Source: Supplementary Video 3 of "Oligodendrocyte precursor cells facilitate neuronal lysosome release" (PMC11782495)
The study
The authors examine places where OPC processes touch neuronal cell bodies, and ask whether these contacts have any bearing on lysosomes inside the neurons, using mouse and human brain tissue and co-cultures.

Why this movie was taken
To follow neuronal lysosomes live near an OPC contact site. Primary mouse cortical neurons are co-cultured with mouse OPCs. Neurons express hM3D(Gq)-mCherry from an AAV (red); OPCs carry the dye CellTrace-FarRed (magenta); LysoTracker, a dye for low-pH organelles such as lysosomes, is green and was added just before imaging. Whether the neurons were chemogenetically activated here is not stated. It is a single merged confocal view, greatly enlarged, with a grid overlay. Scale bar 1 µm. The printed clock, read as h:mm:ss, runs from 0:19:48 to 0:56:09 (about 36 min; the legend says 30 min).

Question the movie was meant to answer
How do LysoTracker-labelled organelles behave over time, in position and brightness, in relation to the OPC process?

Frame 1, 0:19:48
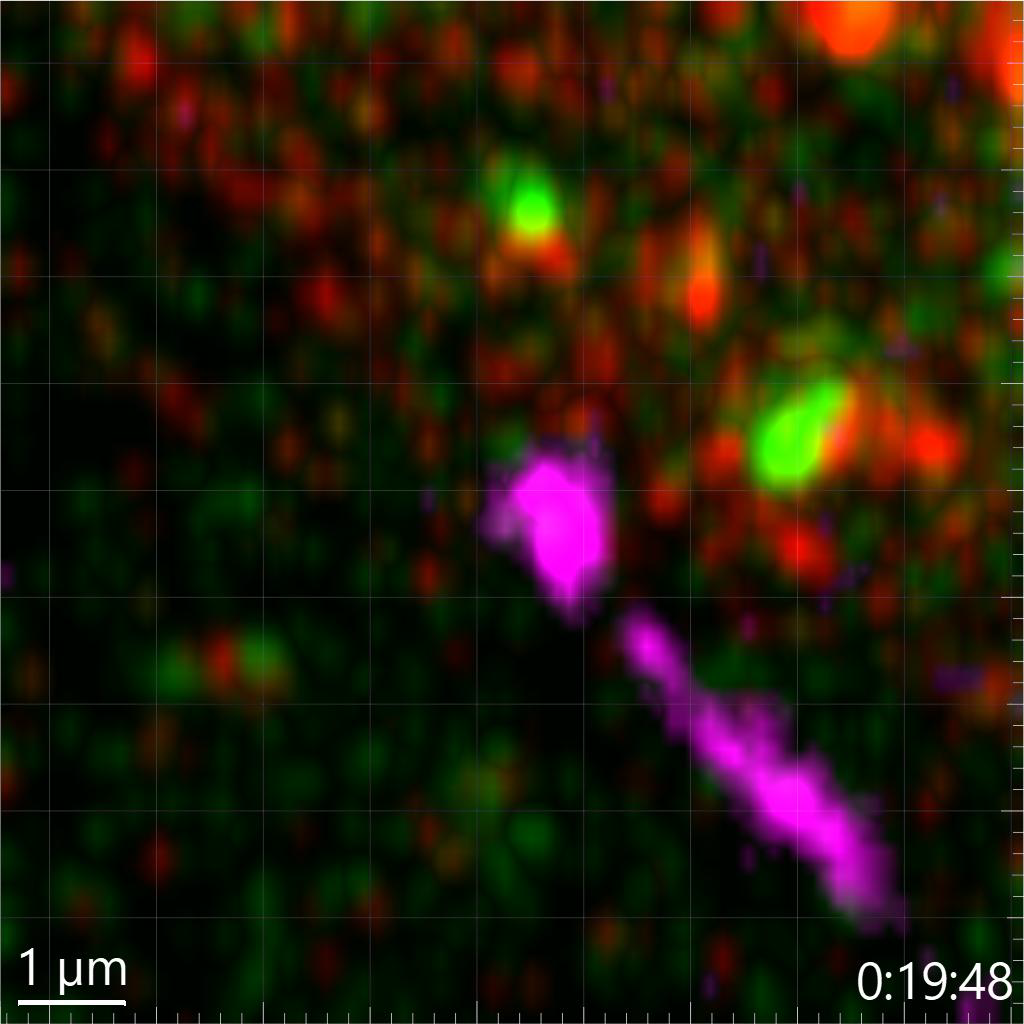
A cortical neuron lies beside a fine OPC process, and the question is whether the neuron's acidic organelles respond to that neighbour. Neurons degrade worn-out proteins and membrane in lysosomes, which the V-ATPase keeps acidic. In other work, motors carry lysosomes along microtubules, and some lysosomes fuse with the plasma membrane and release their contents. LysoTracker accumulates at low pH, so its brightness reports acid content; a later loss could mean fusion, pH rise, bleaching or departure from the focal plane.

At this first time point, the CellTrace-filled OPC process runs as a thin shaft to a swelling about 1 µm wide, probably its tip, at the border of the mCherry-rich region. The gap between them is probably a thin or out-of-focus stretch. The hM3D(Gq)-mCherry signal is punctate, as expected if much of the receptor is in trafficking vesicles, and it outlines no clear plasma membrane, so contact is likely but not resolved.

Two acidic organelles stand out on the neuronal side: an elongated one about 1 µm long, and a smaller one deeper in the mCherry-rich region. Both abut mCherry puncta, which supports a neuronal origin and perhaps receptor in endolysosomes. Both are strongly acidic and lie roughly 1–2 µm from the OPC swelling, neither touching it.

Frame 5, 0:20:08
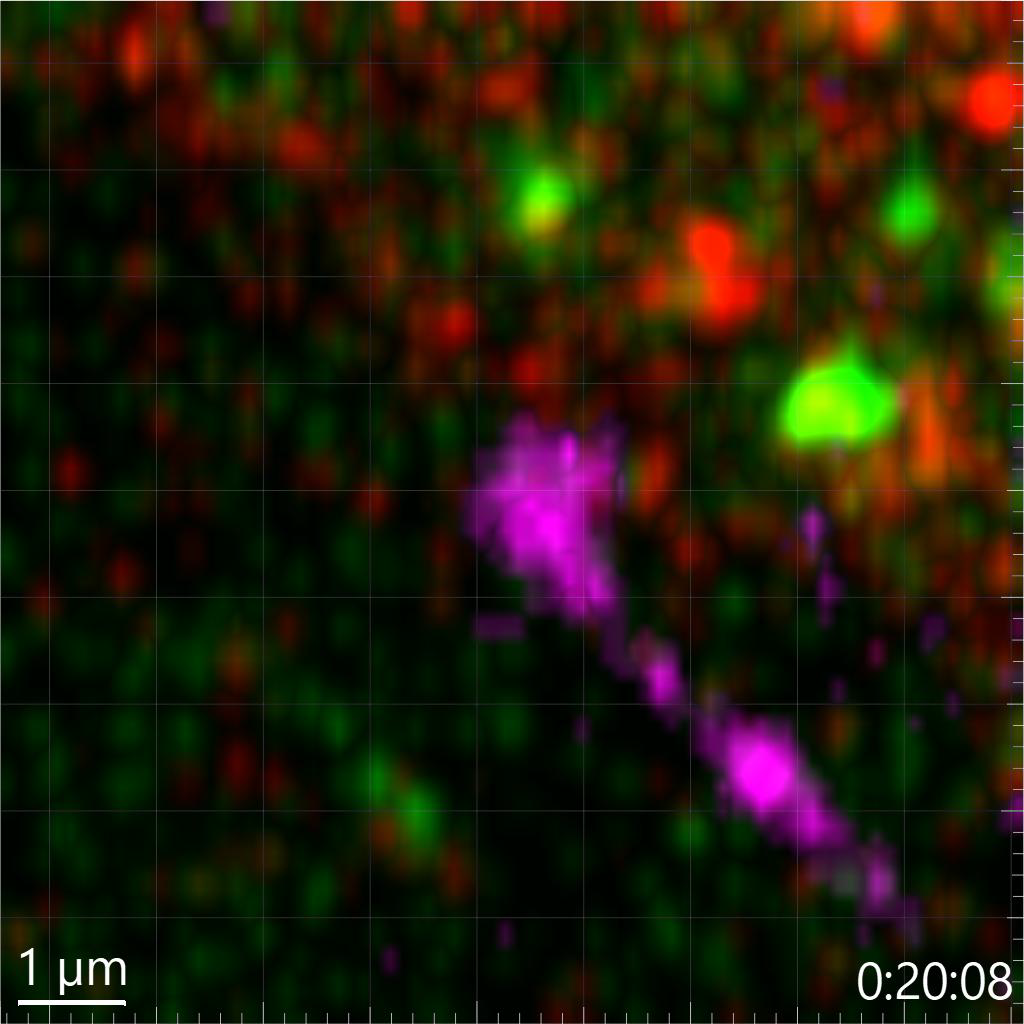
The neuron's acidic organelles are shifting locally, with no sign yet that they are drawn to the OPC or emptying beside it. The larger one turns, and its centre moves about 0.3 µm in the first 10 s and about 0.4 µm in all, slightly away from the OPC swelling. Motor-driven lysosome runs in the axons of other neurons average about 1.5 µm/s (PMC7478246), so this looks more like a tethered or crowded organelle being jostled. Its LysoTracker signal does not fall, so it has kept its acid content.

The smaller organelle dims and then partly recovers within seconds, which fits movement through the focal plane better than release. A third acidic punctum appears deeper in the neuron, and a large mCherry compartment between the first two swells into view and shrinks again; both probably also crossed the focal plane.

The OPC swelling stays anchored at the neuronal border, and a thin CellTrace-filled neck now bridges the earlier gap, supporting a single continuous process.

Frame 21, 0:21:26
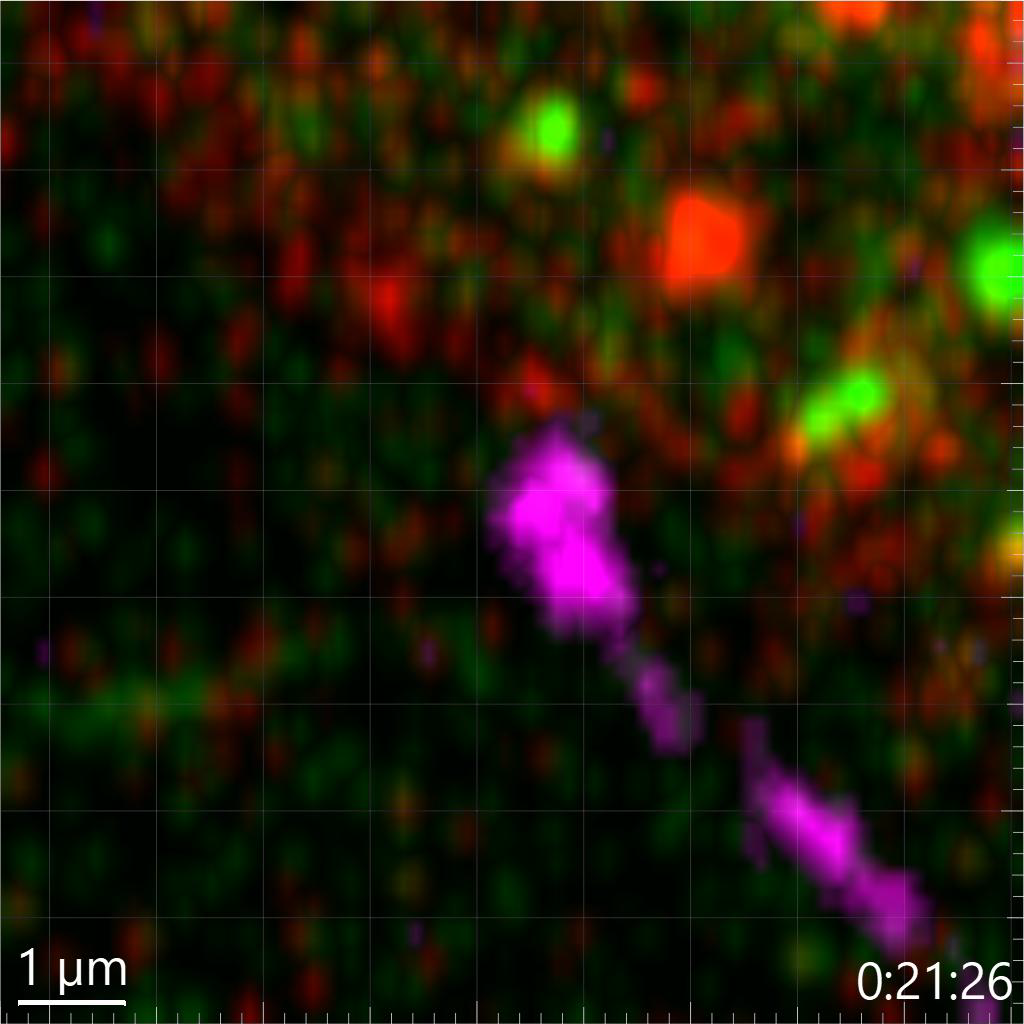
The neuron's largest acidic organelle, the one nearest the OPC swelling, loses much of its LysoTracker signal without travelling toward that swelling. It narrows by 0:20:32, dims by 0:20:42, rebounds at 0:20:52 and then fades again, ending as a smaller, two-lobed body at nearly the same place, almost 2 µm from the OPC, with roughly 60% of its starting signal. Other acidic organelles stay bright, so general bleaching cannot explain the drop. A pH rise, fission or partial release is possible, but the quick rebound and changing shape fit tilting or drift out of focus at least as well, and no fusion with the plasma membrane is resolved.

The smaller organelle stays put for most of the interval, then shifts about 0.6 µm deeper into the neuron in the last 14 s, so it too is not drawn to the OPC. The third punctum moves next to another acidic organelle at the border of the imaged area and can no longer be told apart, whether by clustering, fusion or leaving view.

The mCherry compartment persists throughout, changing shape, so it is a lasting structure rather than a passing one. The OPC swelling stays anchored.

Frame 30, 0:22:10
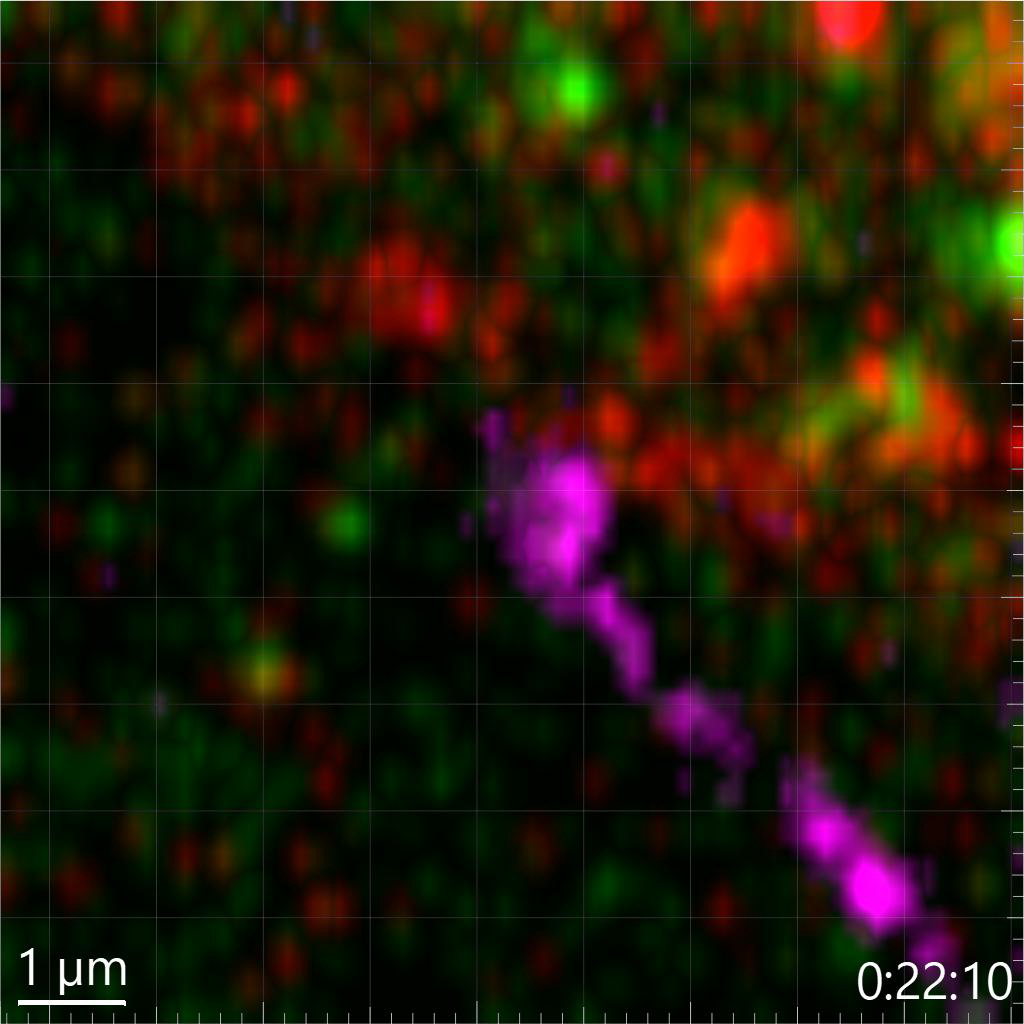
The neuron's acidic organelle nearest the OPC swelling loses LysoTracker signal again, more deeply than before and still without approaching the process. Its two bright lobes broaden and dim by 0:21:36, leave one small punctum at 0:21:46, and almost vanish by 0:21:56. A faint elongated body is back at 0:22:06, and dim patches among mCherry puncta remain at 0:22:10, almost 2 µm from the OPC, with about a quarter of the starting signal. The smaller organelle is still bright at 0:21:56, so bleaching does not explain the loss. The brief return of an elongated shape keeps focal drift, tilting or fission likely. A pH rise or partial release is possible, but no fusion with the plasma membrane is resolved.

The smaller organelle drifts about 0.4 µm further from the OPC and dims slightly at the end. The mCherry compartment breaks up and looks compact again, with transient LysoTracker overlap along one side, perhaps from a neighbouring endolysosome. The OPC swelling stays anchored, and neuronal mCherry puncta now lie right beside it, making contact more plausible.

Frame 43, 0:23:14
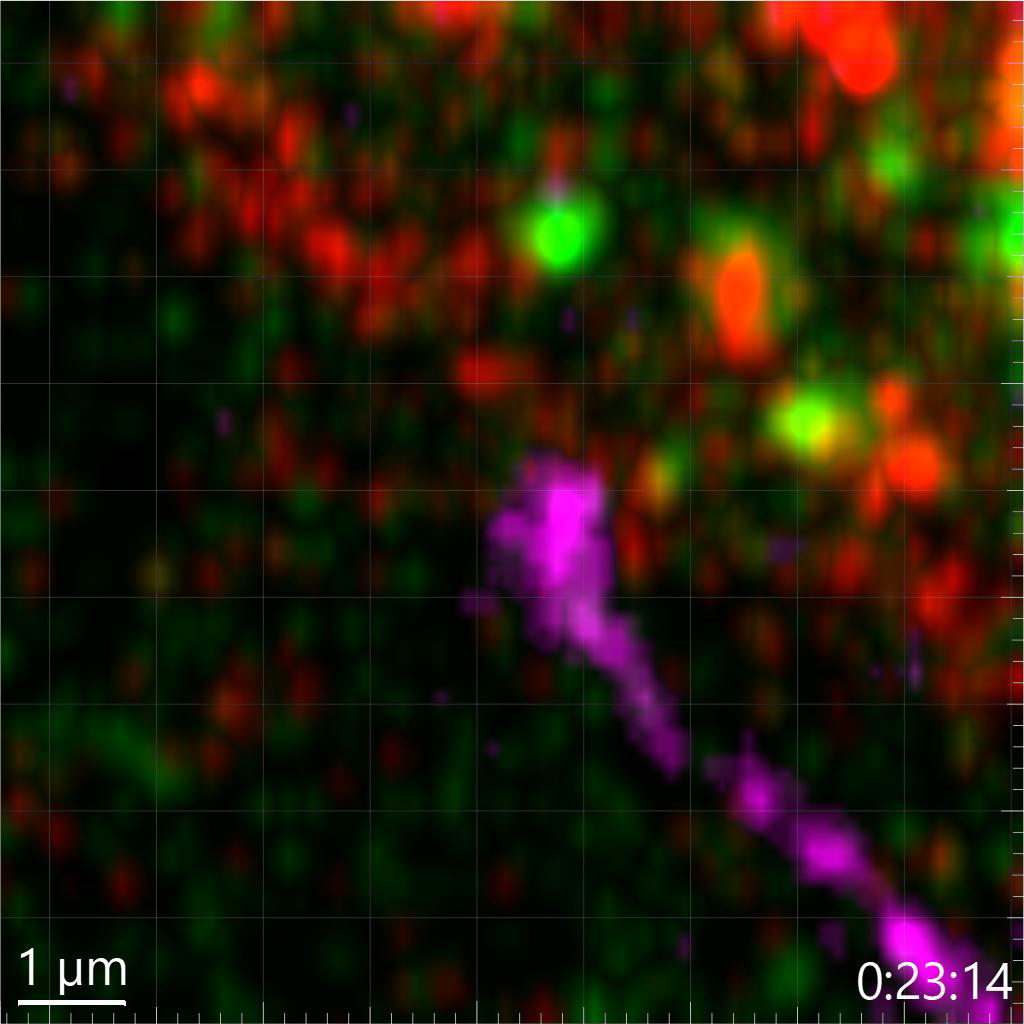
The neuron's smaller acidic organelle makes the first clear move toward the OPC process. It holds its place, with some flicker, until 0:23:04, then lies about 1.3 µm closer at 0:23:14, its edge still roughly 1.7 µm from the swelling. Neighbouring mCherry structures shift much less, so drift cannot explain the jump. If this is the same organelle, its average of at least 0.13 µm/s after a long pause fits a short motor-driven run, though one run does not show attraction to the OPC. It arrives bright, so it has kept its acid content.

The organelle nearest the OPC regains some LysoTracker signal, brightening at 0:22:55, dimming, then returning as a compact body about 2 µm from the swelling. Complete emptying is now unlikely. The return reaches only about half of the signal at the start of the movie, while the smaller organelle has kept its own, so focal movement or reversible pH change fits the flicker but some net loss remains possible. Its mCherry overlap again suggests receptor in, or beside, an endolysosome. The OPC swelling stays anchored.

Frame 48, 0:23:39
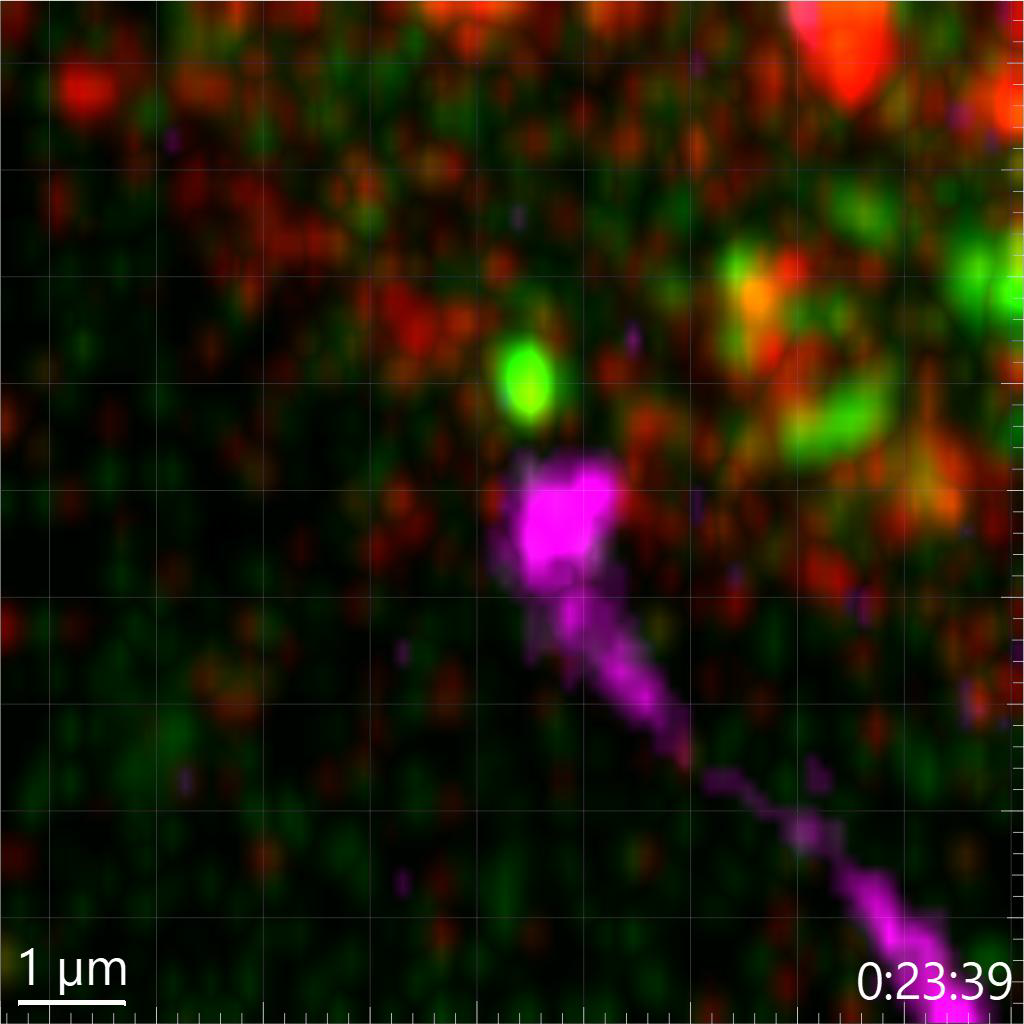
The neuron's smaller acidic organelle continues its run toward the OPC process and slows close to the tip. It covers about 0.9 µm by 0:23:19 and 0.5 µm more by 0:23:29, then barely moves, ending with its edge 0.3–0.4 µm from the swelling. An apparent pause at 0:23:24 is uncertain because that image repeats the one before. The OPC swelling and the large mCherry compartment shift far less, so the organelle itself closed the gap. Two consecutive steps in one direction strengthen the case for motor transport, perhaps ending in tethering or capture near the neuronal surface, though chance arrival along a microtubule remains possible.

The organelle stays about as bright as before the run, so it is still acidic and shows no sign of release. Meanwhile the larger organelle, formerly nearest the OPC, stretches back to about 1 µm and stays over 1.5 µm away. Its recovered shape supports tilting or focal movement behind part of its earlier losses, but its total LysoTracker signal is still under half of that at the start, so partial loss of acid content or dye cannot be excluded.

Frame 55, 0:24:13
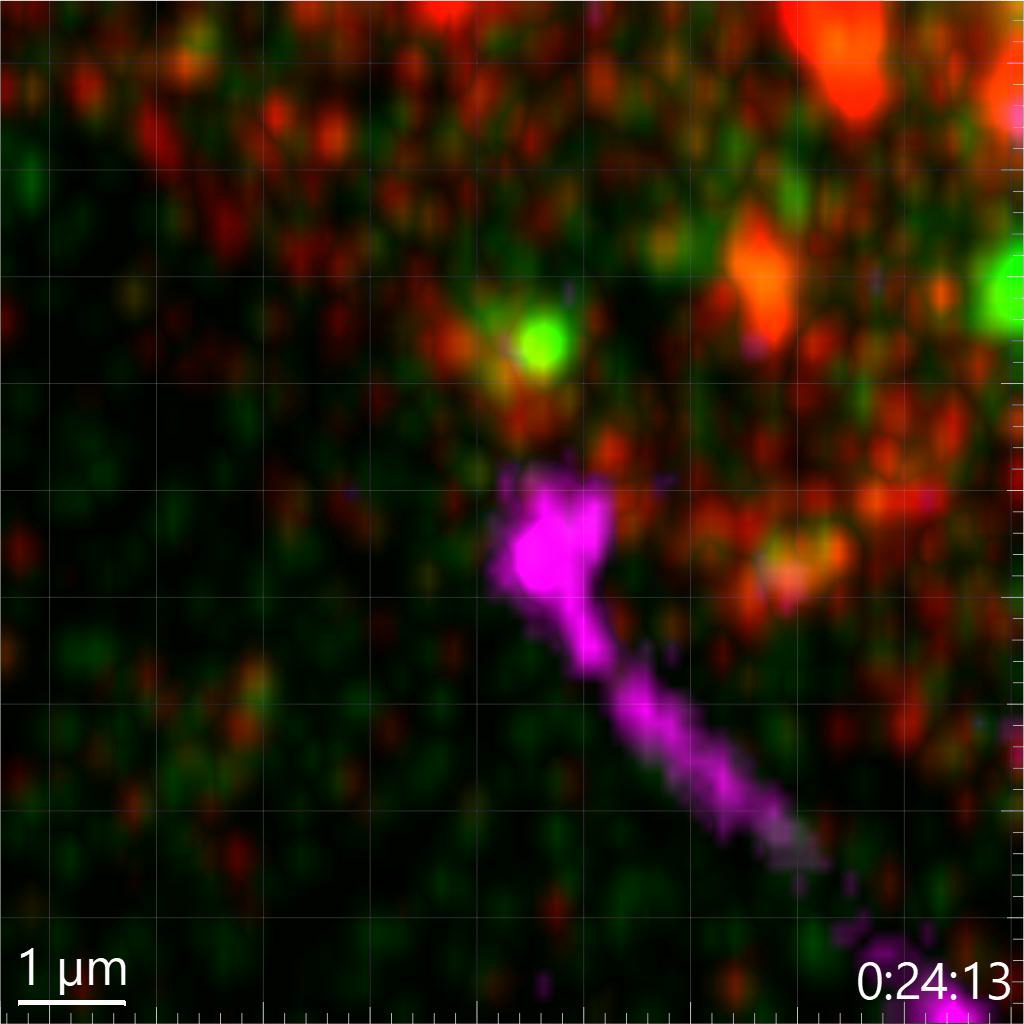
The neuron's smaller acidic organelle pauses beside the OPC tip, then backs away without emptying. It stays within about 0.3–0.6 µm of the swelling until 0:24:03, dimming at 0:23:48–0:23:58 and recovering, then lies about 0.5 µm deeper by 0:24:13, leaving a gap of nearly 1 µm with mCherry puncta in between. The swelling and the large mCherry compartment shift much less, so the organelle itself moved. A stay of roughly half a minute followed by reversal fits loose tethering or back-and-forth motor transport, and weakens the idea of firm capture. Its recovered brightness argues against full release here.

The larger organelle fades and seems to move. At 0:23:48 it is a compact LysoTracker body beside an mCherry-overlapping one. By 0:24:03 the strongest LysoTracker spot lies about 0.8 µm nearer the neuronal edge, and at 0:24:13 only a faint, mostly mCherry patch is found, more than 1 µm from the old site and with its edge just over 1 µm from the OPC swelling. The organelle may have made a short run, or it may have faded while another compartment came into focus. Fission, pH rise and departure from focus therefore remain open for its fading. The OPC neck breaks up and reappears while the swelling stays anchored, probably as the process bends through the focal plane.

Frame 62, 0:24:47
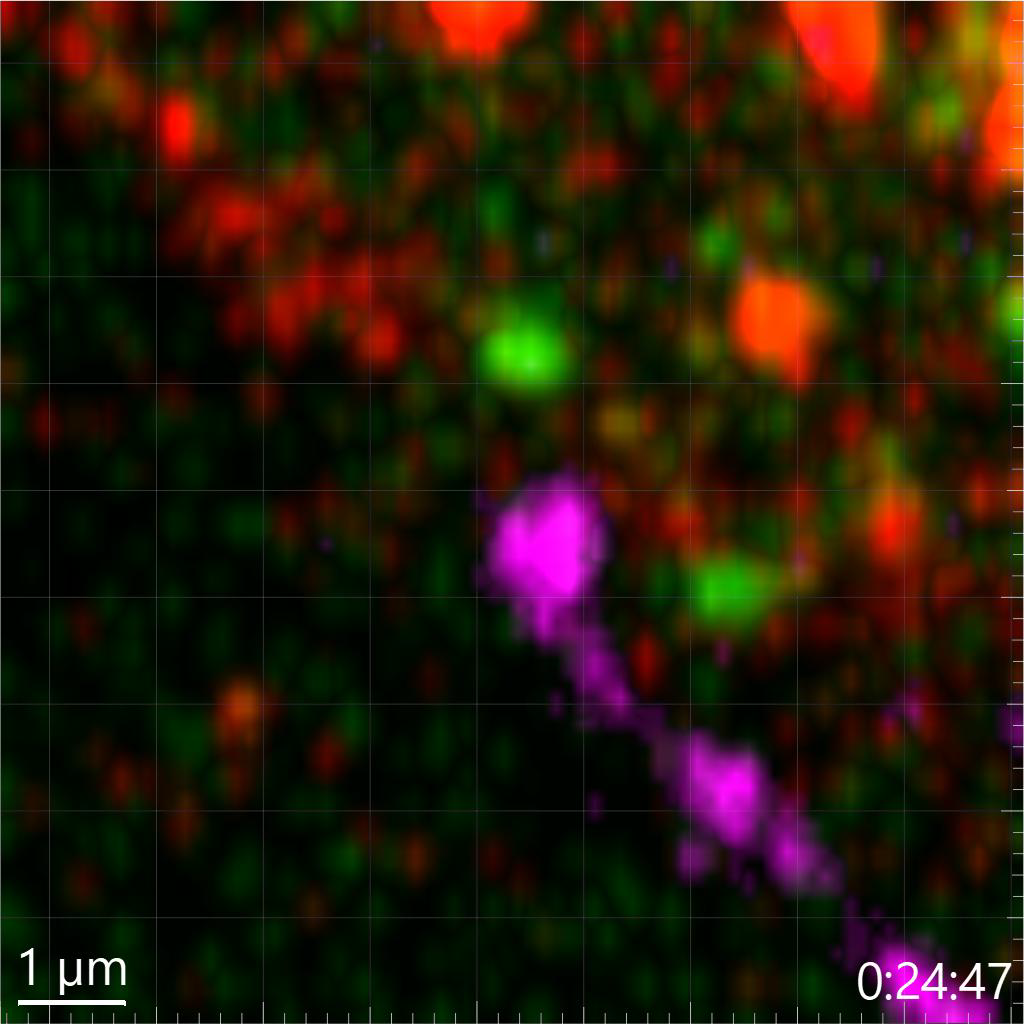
A second acidic organelle in the neuron edges toward the OPC process, while the smaller one lingers near the tip without closing in. The faint mixed patch, perhaps the larger organelle seen earlier, creeps about 0.6–0.7 µm toward the swelling over 34 s, ending with its edge about 0.8 µm away. The swelling stays anchored and the large mCherry compartment shifts in a different direction, so whole-field drift does not explain the approach. This slow creep looks more like constrained movement or brief motor pulls than a sustained run. LysoTracker and mCherry alternate in dominance along the way, before LysoTracker clearly predominates at 0:24:47. If this is the larger organelle, its last fading was not complete emptying; a rotating endolysosome, paired compartments or reversible pH change could explain the alternation.

The smaller organelle dims at 0:24:23 and 0:24:42 but recovers each time, ending broader and still about 0.8 µm from the swelling. It has stopped retreating, which fits loose confinement near the contact site, and it shows no lasting release.

